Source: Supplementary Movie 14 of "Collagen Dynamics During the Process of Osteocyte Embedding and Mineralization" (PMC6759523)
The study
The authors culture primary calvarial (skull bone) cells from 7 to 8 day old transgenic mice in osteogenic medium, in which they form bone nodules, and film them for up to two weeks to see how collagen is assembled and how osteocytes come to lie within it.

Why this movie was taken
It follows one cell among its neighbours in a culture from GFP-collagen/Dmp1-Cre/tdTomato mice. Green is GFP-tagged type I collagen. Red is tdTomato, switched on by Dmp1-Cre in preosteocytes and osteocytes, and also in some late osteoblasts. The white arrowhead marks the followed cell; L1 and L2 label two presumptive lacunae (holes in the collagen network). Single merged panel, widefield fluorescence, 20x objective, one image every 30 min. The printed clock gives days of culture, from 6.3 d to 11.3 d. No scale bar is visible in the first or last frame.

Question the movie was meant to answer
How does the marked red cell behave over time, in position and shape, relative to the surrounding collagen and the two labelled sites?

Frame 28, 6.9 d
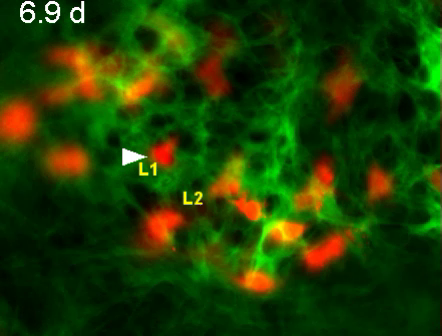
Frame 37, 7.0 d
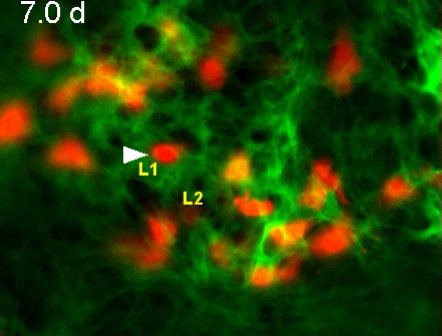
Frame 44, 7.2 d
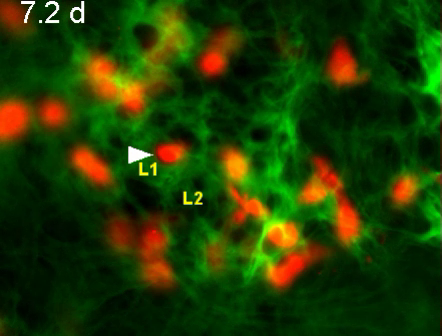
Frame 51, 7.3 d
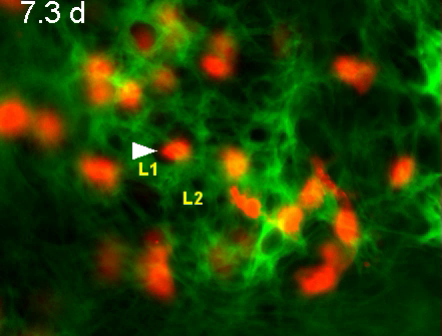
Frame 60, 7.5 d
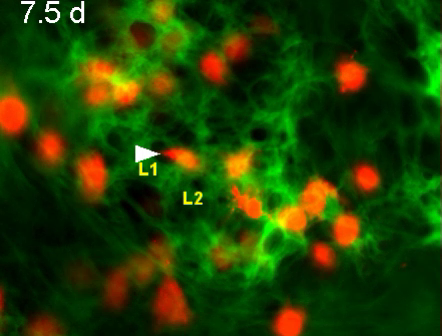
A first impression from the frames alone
A collagen gap is left larger than it was found: L1 widens during one cell's temporary stay and departure. Seen: the marked cell enters an existing gap by about 6.9 d and leaves between 7.5 and 8.1 d. L1's dark area is then roughly double its 6.3 d size and holds that size while empty (comparison in the earlier notes). The thick-rimmed gap, entered only partly by a tagged cell, and the gap where the marked cell began change much less. Inference: a motile tdTomato cell remodels a presumptive lacuna before any permanent embedding, so lacuna shape may be the sum of several visitors. Pushing, local collagen cleavage, network tension or a depth change could each explain it.

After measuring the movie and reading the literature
Bone-cell gap stays larger after a cell visits
In one culture film, one small hole in the collagen mesh doubled in area while a bone-forming cell squeezed in and out over about 30 hours, and it stayed larger afterwards; other holes widened with almost no tagged cell inside, and most visited holes did not widen, so the cause is untested.

The tests that would show why this gap widened cannot be run on this movie: depth stacks, a label for every cell, inhibitors. The one control that could be run came out against a general rule. Of 16 well-tracked gaps, 1 of 9 with repeated red signal widened 1.6-fold or more, against 3 of 7 without; one of those three has a leaking contour.

In forming bone, future osteocytes come to lie in small holes in the collagen mesh. The source paper uses this movie to show a tagged cell resting in one hole, L1, and then moving to another, L2. The first reader noticed that L1 looked about twice as large after the cell left.

That observation is correct for this one gap. L1 goes from about 270 to 534 px2 and stays near 506 px2 through frame 123; the ratio is about two with other contour levels and with the gamma undone. Blurring the early frames does not reproduce it, and the collagen around L1 dilates by only 5-15%. The median ratio over 20 tracked gaps is 1.05.

The timing fits the visitor, with a caveat. A faint process touches L1 and withdraws, and the tip enters at frames 12-13. At the 35% contour, area is flat before entry, climbs by about half as the cell fills L1, holds, climbs again as the cell pulls out, and then stays roughly level. At the half-depth contour some growth precedes entry. The cell may also hide the rim, so the before-and-after comparison is firmer than the steps.

Other results cut against the cell as cause. The gap the same cell started in changed 1.18-fold after it left, and a briefly occupied gap 1.08-fold. Nearly red-free gaps widened fourfold and 1.8-fold, the latter near L1 on the same first day. Untagged cells are invisible here. L1's floor brightens while other gaps darken, so it may not be empty, and choosing the best of five planes leaves a depth effect open.

I put widening of L1 by the marked cell at about 45%: the leading explanation, untested. Movement in and out of lacunae and outward pushing of collagen are already in the source, and lasting channels left by cells are known in gels. What remains is one gap left enlarged by a temporary tenant. No other movie that I looked at offered a second vacated gap.

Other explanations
1) Untagged cells or general nodule rearrangement open gaps, and L1 happened to be one (about 30%).
- For: the nearly red-free widening gaps. L1's floor brightens from 17 to 33 while (254,135) darkens from 30 to 11 and (134,190) from 37 to 3, so L1 may hold an untagged cell or be overlaid by collagen. Pre-entry creep at the half-depth contour.
- Against: the rises follow the tagged cell's entry and exit, and ring strain is small.

2) Change of optical section (about 20%). The paper picks the best of 5 planes, and a lens-shaped hole has different widths at different depths.
- For: brighter floor and falling sharpness.
- Against: median ratio 1.05 over 20 gaps, simulated lateral blur does nothing, no step at frame 28. Blur is not a test of depth, so this is not excluded.

3) Local collagen cleavage by the cell (about 5% as main cause). No test in this movie. The rim gets brighter (85 to 102), which fits displacement at least as well.

4) Display, overlay or segmentation artefact: not supported.

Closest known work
Nearest, opened: PMC6759523 (the source). Same event, and the same idea that cells push collagen outward to form lacunae. It treats L1 as already formed and, in what I read, does not report its size. What is left as new is one measured gap that stays about twice as large after a temporary tenant leaves.

Also opened: PMC6175826. Cancer cells in plastic alginate/basement-membrane gels mechanically open channels that persist after they move on or are lysed. Same principle of a lasting opening; different cell, matrix and scale, and with mechanism tests that are absent here.

Not opened: PMC6015082 and PMC8115695 (abstracts only), on MT1-MMP pore widening and plastic collagen remodelling by organoids. Lu et al. 2018, cited by the source for osteoblasts pushing collagen into holes, was not found and is known only through the source.

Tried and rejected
- Drift, duplicates, splices: none match the change.
- Lateral focus blur: no effect on L1's area.
- Gamma: ratio stays about 1.9.
- Regional stretch: ring factor 1.15 or less.
- Red visit as a predictor of widening across gaps: fails, 1 of 9 versus 3 of 7. Red in projection does not prove entry into the same plane, so this is a coarse test.
- Gap (402,99), counted as 1.7x: its contour leaks and is back near its starting area by frame 123. Without it the unvisited count is 2 of 6.
- Detecting gaps late and tracking them backward also found widening at (235,93), (160,118) and (211,119), 1.8-2.3x with little red at their centres; these tracks jumped 7-8 px and are doubtful.
- Video_7, opened in the hope of a DIC view of the same field, shows a different-looking nodule.
- A check returned no output and was rerun as a check.

